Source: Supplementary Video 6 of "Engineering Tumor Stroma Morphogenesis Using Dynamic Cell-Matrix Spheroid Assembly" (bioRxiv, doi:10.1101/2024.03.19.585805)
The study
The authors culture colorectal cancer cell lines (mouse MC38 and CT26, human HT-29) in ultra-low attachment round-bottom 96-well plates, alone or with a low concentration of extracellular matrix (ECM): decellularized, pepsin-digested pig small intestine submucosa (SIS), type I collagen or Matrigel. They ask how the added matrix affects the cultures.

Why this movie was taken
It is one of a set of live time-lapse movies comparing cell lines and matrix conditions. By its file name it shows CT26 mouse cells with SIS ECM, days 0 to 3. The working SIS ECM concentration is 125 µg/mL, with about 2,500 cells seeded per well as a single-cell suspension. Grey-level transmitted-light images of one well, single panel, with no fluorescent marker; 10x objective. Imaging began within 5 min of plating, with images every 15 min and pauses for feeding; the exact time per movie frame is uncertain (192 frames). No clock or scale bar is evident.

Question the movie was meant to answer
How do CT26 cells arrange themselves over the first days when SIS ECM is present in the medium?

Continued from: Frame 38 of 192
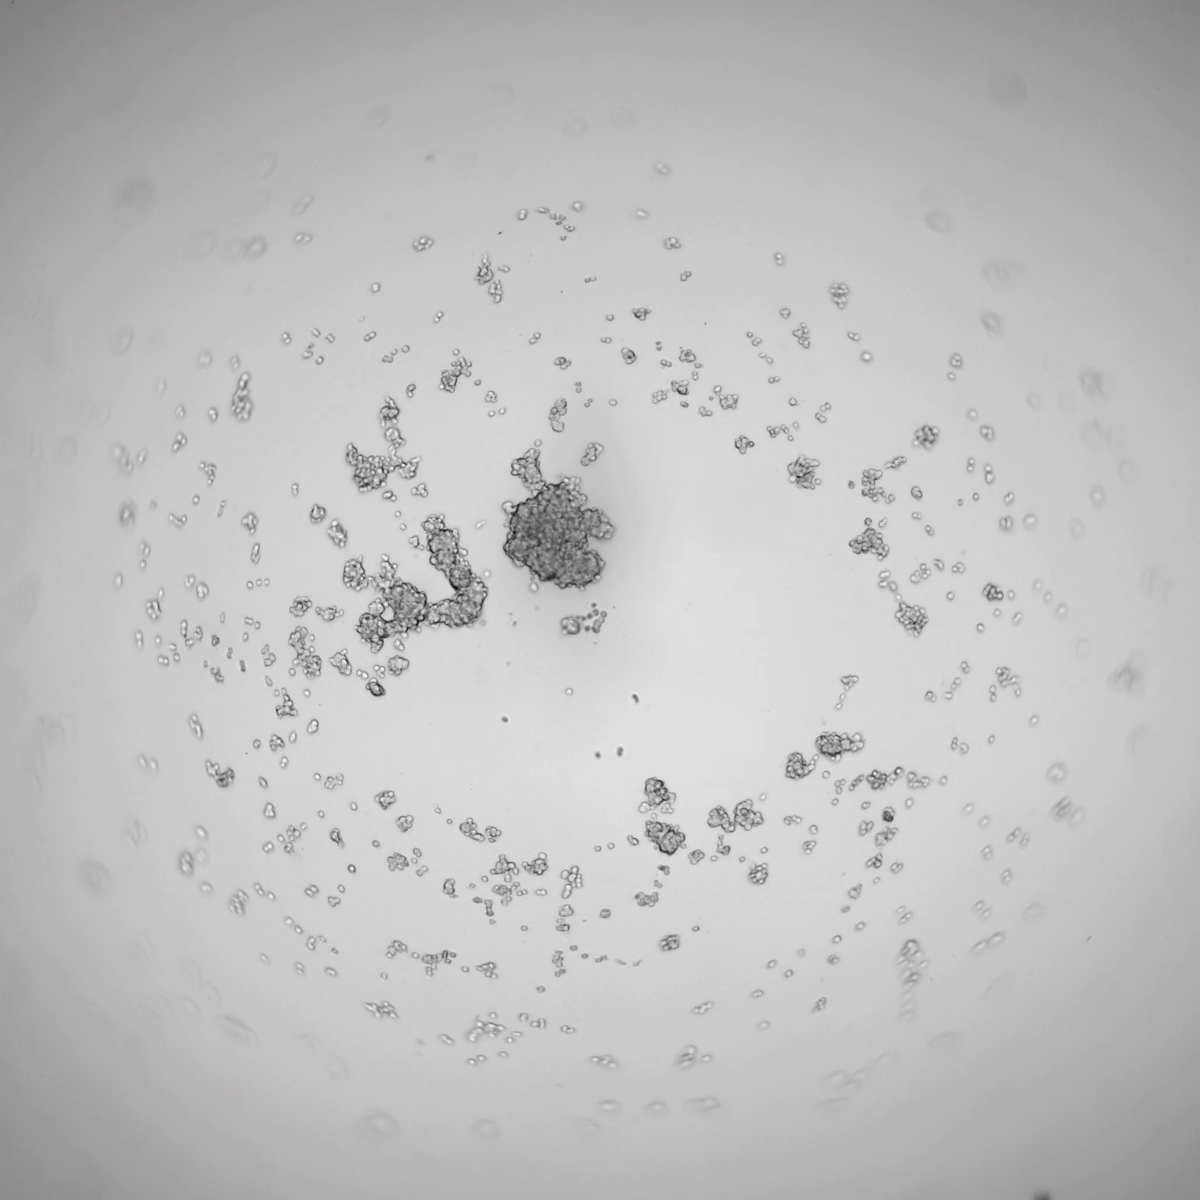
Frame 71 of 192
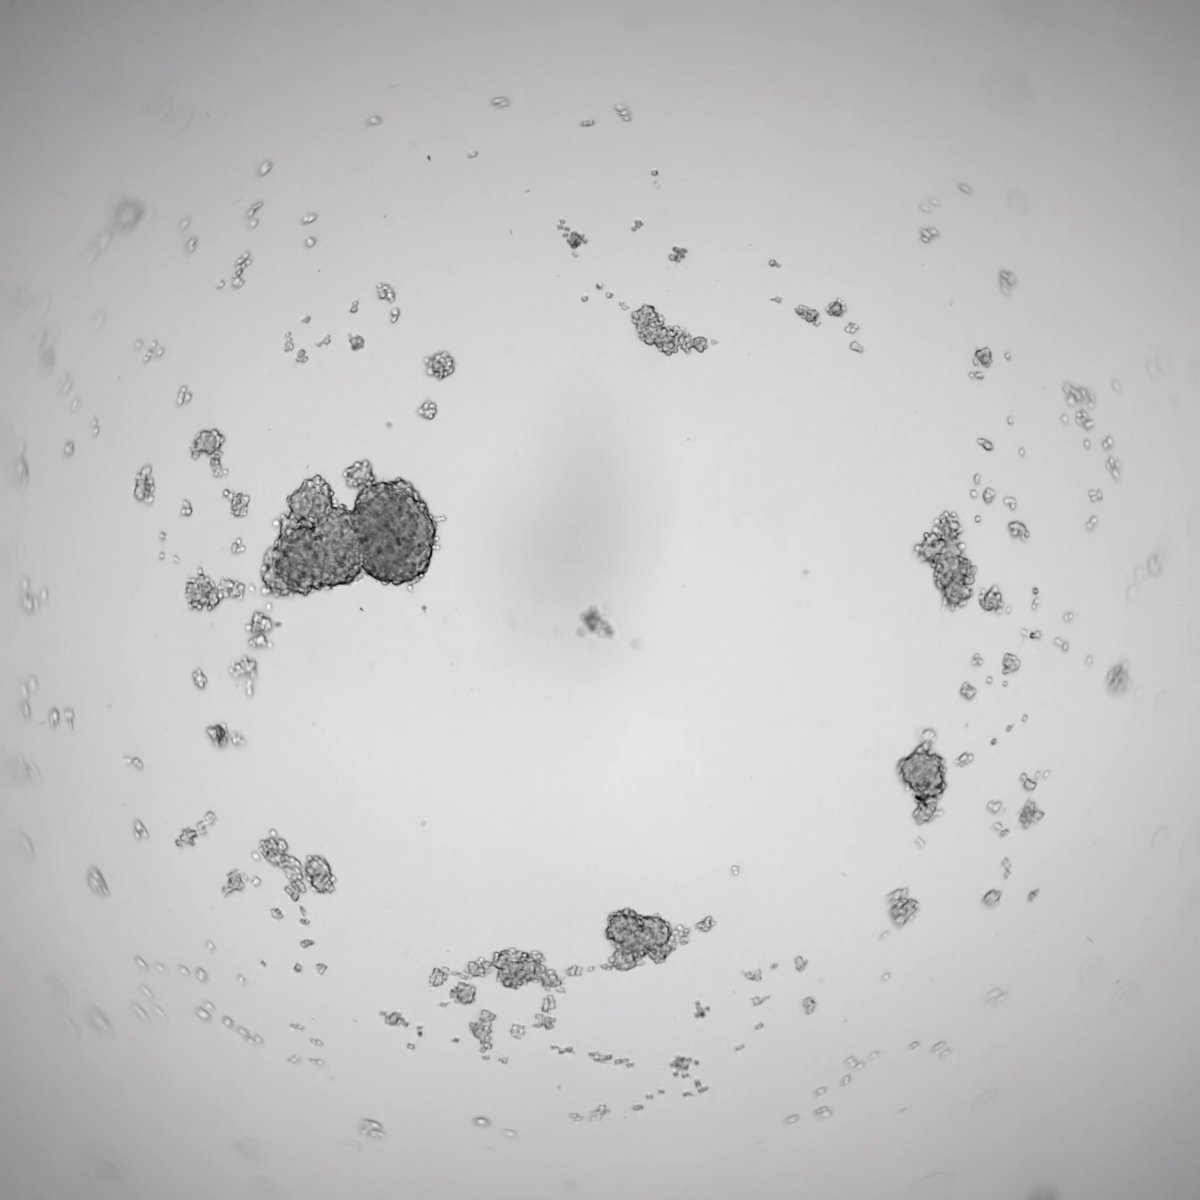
The CT26 cells are consolidating into several compact tissues around a widening bare floor, rather than one central spheroid. By roughly 18 hours, if frames are 15 minutes apart, the main body has smoothed and darkened. The cord beside it shortened into a lobed mass, touched it at about 13 hours and is now pressed against it. Cohesion and cortical actomyosin tension probably drive this rounding, but a clear notch shows that fusion is incomplete.

The joined bodies now lie farther from the centre, and the inner edge of the surrounding ring has kept retreating outward. Rolling downhill cannot explain this. A thin SIS network, torn open at the centre and pulled back toward the wall, could, though flow remains possible. A small group of cells remains near the centre, perhaps detached from any such network.

Around the ring, larger clumps have replaced many singles, probably through local merging, with proliferation possibly contributing.

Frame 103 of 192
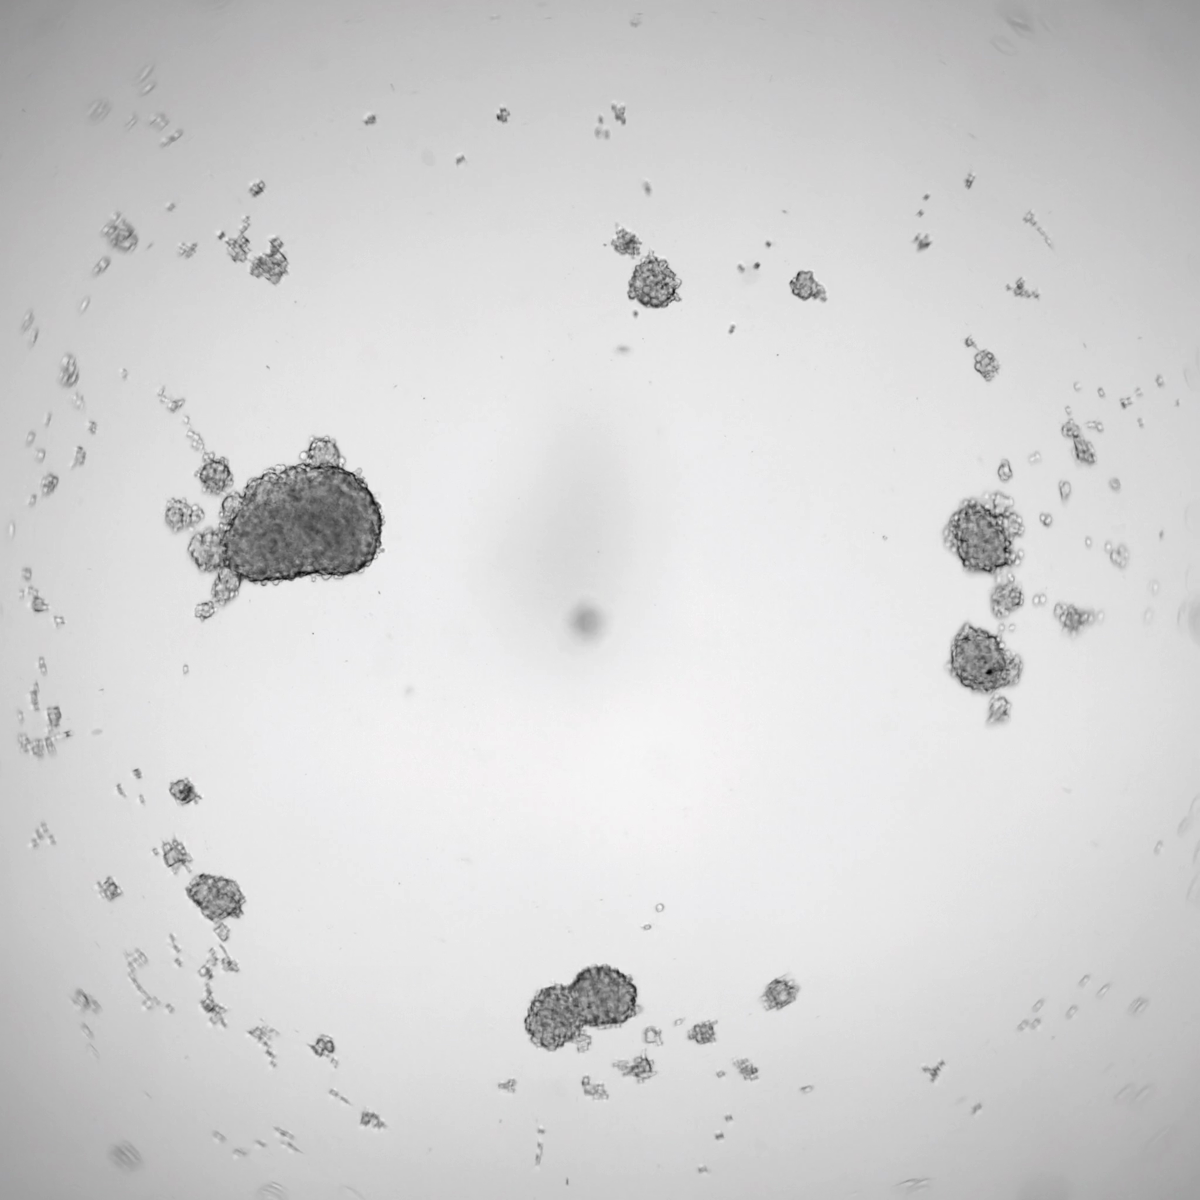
The CT26 tissues are now fusing like viscous drops. By roughly 26 hours, if frames are 15 minutes apart, the two joined bodies have become one smooth oval mass without a notch, so cells have probably exchanged neighbours across the old contact under cohesion and cortical actomyosin tension. Across the well, the elongated clumps have rounded, and two neighbours below met at about 22 hours and now form a doublet, an earlier stage of the same fusion.

The core of the large mass has changed little over the last few frames, but it is still gaining cells: several small satellites have docked on its outer side and top, and others crowd close by.

The clumps bordering the bare floor lie farther outward on all sides, which a current in one direction would not explain. A torn SIS sheet retracting toward the wall fits better, and some small clumps and cells line up in strings as if along taut fibres, but no fibre is visible. There are fewer scattered singles, probably captured by clumps, though some may have died.

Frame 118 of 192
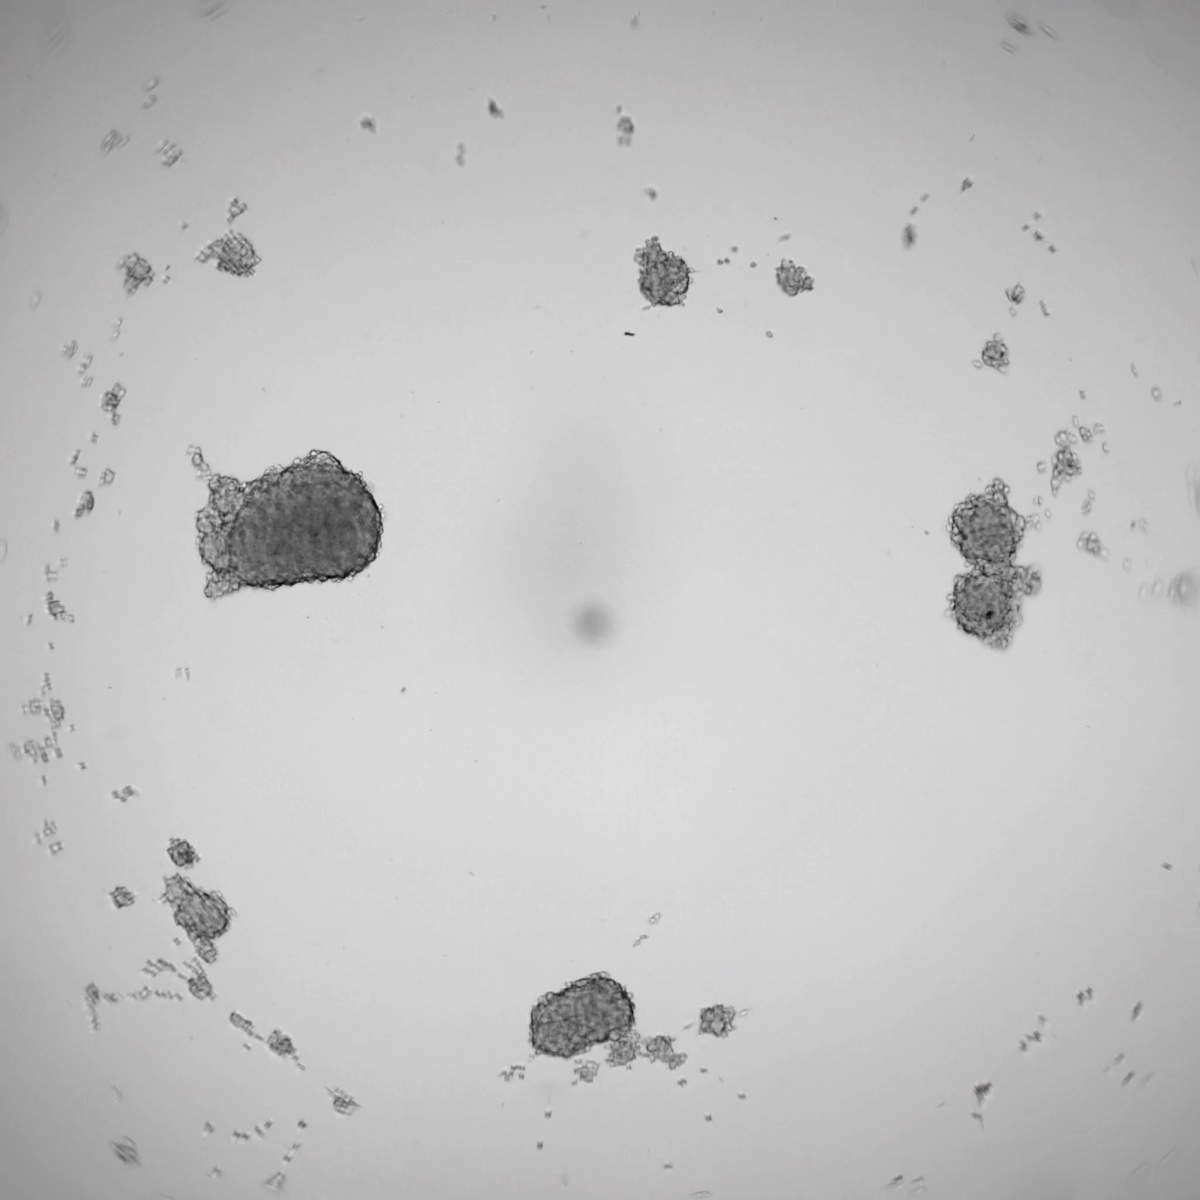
The CT26 tissues keep merging with their nearest neighbours, now mainly along the ring. Over roughly four hours, if frames are 15 minutes apart, the lower doublet has become one oval with only a shallow shoulder left at its old waist. The large mass has taken in its satellites as a looser outer cap, not yet compacted like the older tissue.

Two clumps across the well have met mostly because one travelled along the ring, the small clump between them ending up at their side. Both lie about equally far from the bare centre, so sliding downhill explains this poorly; contraction of shared SIS strands through integrins and actomyosin is more likely. The contact remains pinched, so adhesion has preceded fusion.

Outward retreat has nearly stopped, so any remaining tension may act chiefly between neighbours. Some stray cells have elongated and lined up, including a short file inside the clearing, where two were round before. They are probably gripping unseen fibres, so the clearing may not be matrix-free, as my torn-sheet picture implied.

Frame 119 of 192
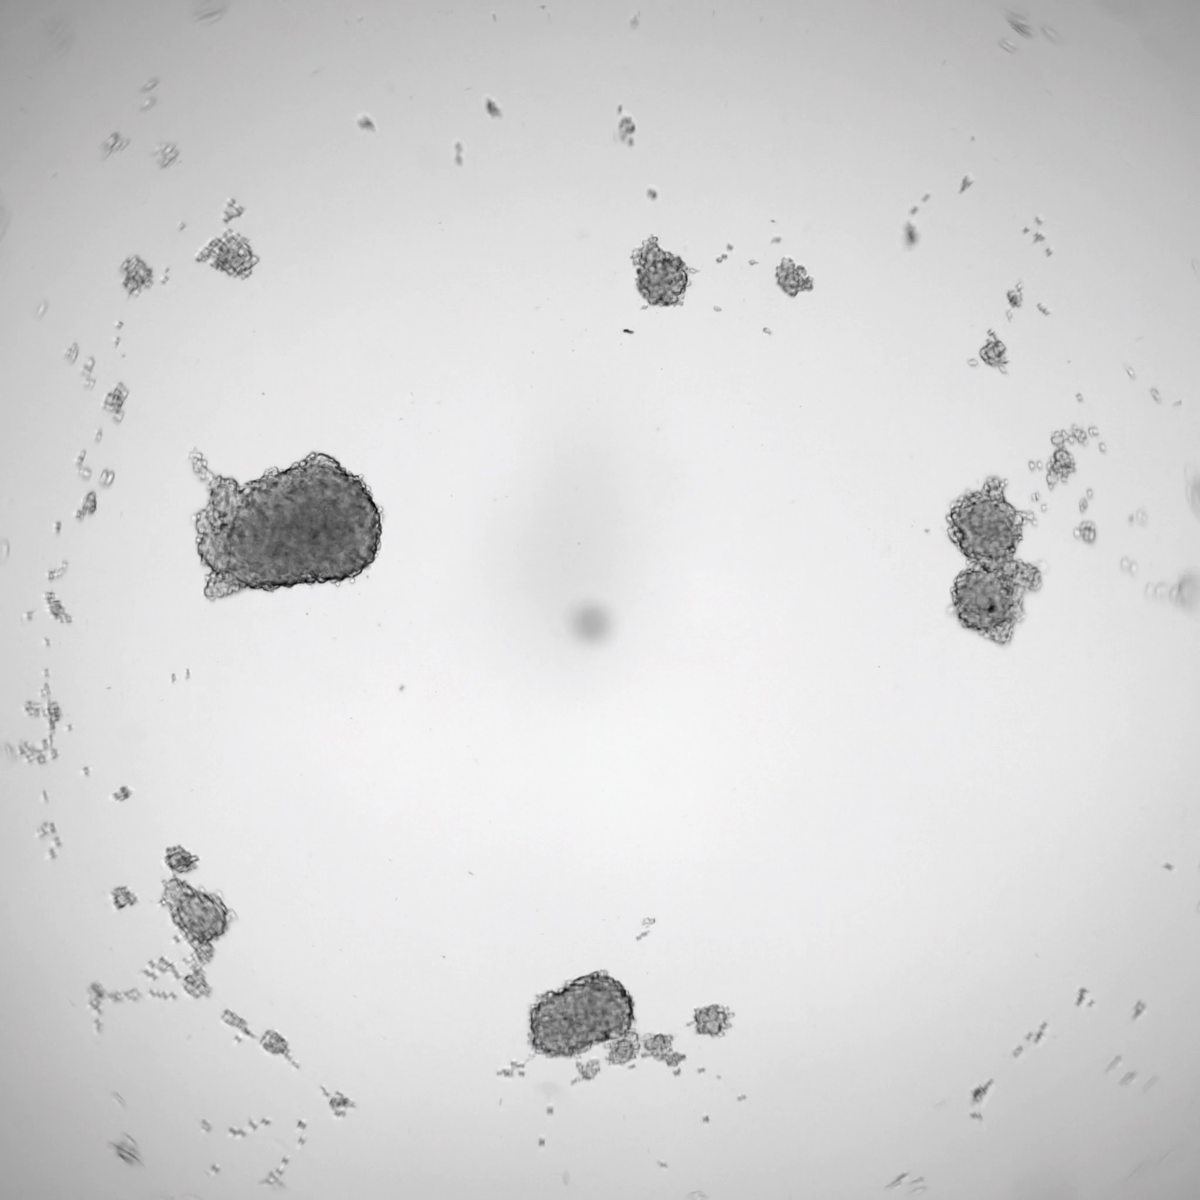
The CT26 tissues are in a slow phase: over one frame, probably about 15 minutes, fusion barely advances while single cells and small clumps keep shifting. The paired clumps across the well still share the same pinched contact, and the lower oval and the large mass hold their outlines. Fusion needs many cells to exchange neighbours, which took hours in the earlier pairs, so this lag is expected. The looser cap on the large mass may be blending into older tissue, but the whole field is brighter, so slight differences in darkness are not reliable.

Small bodies move more readily. Beside the lower ring, a small clump has edged toward its larger neighbour, nearly closing the gap. In the clearing, the short file has drawn together, whereas another close pair has separated slightly. Such opposite local moves suit individual crawling or tugging on unseen SIS strands better than one shared current, though drift remains possible. The file's quick shortening makes my reading of its cells as stretched along a taut fibre less secure.

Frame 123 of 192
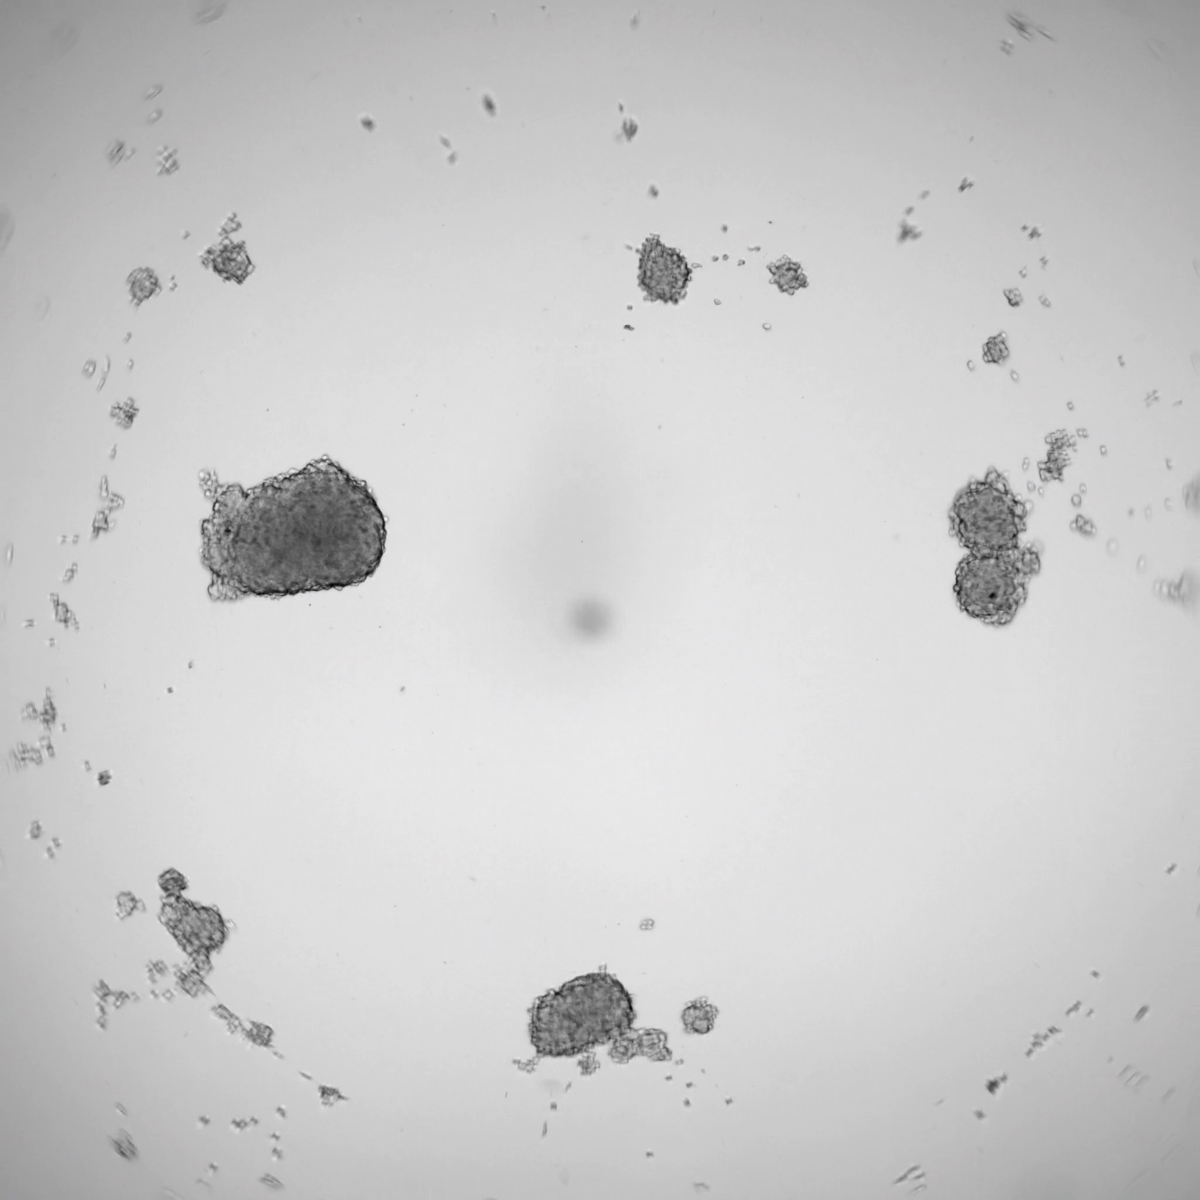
The CT26 tissues are growing by docking small clumps onto larger bodies while those bodies compact, again along the ring. Over about an hour, if frames are 15 minutes apart, the small clump beside the lower-flank tissue has crossed its gap and now touches the tip. Two satellites by the lower oval have become one group.

The docked tissue and the beaded string of cells below it have moved toward each other. One current would not draw both together, whereas actomyosin pulling through a shared, unseen SIS strand probably would.

In the pair across the well, stray edge cells have been drawn in, each lobe has rounded and they now press along a flatter, clearer boundary. Adhesion has strengthened, but mixing has not visibly begun.

Several small clumps outside the large mass have edged inward, so the former outward retreat no longer holds everywhere. In the clearing, the shortened file is now a tiny rounded group, favouring cell–cell cohesion over cells held stretched on a fibre.

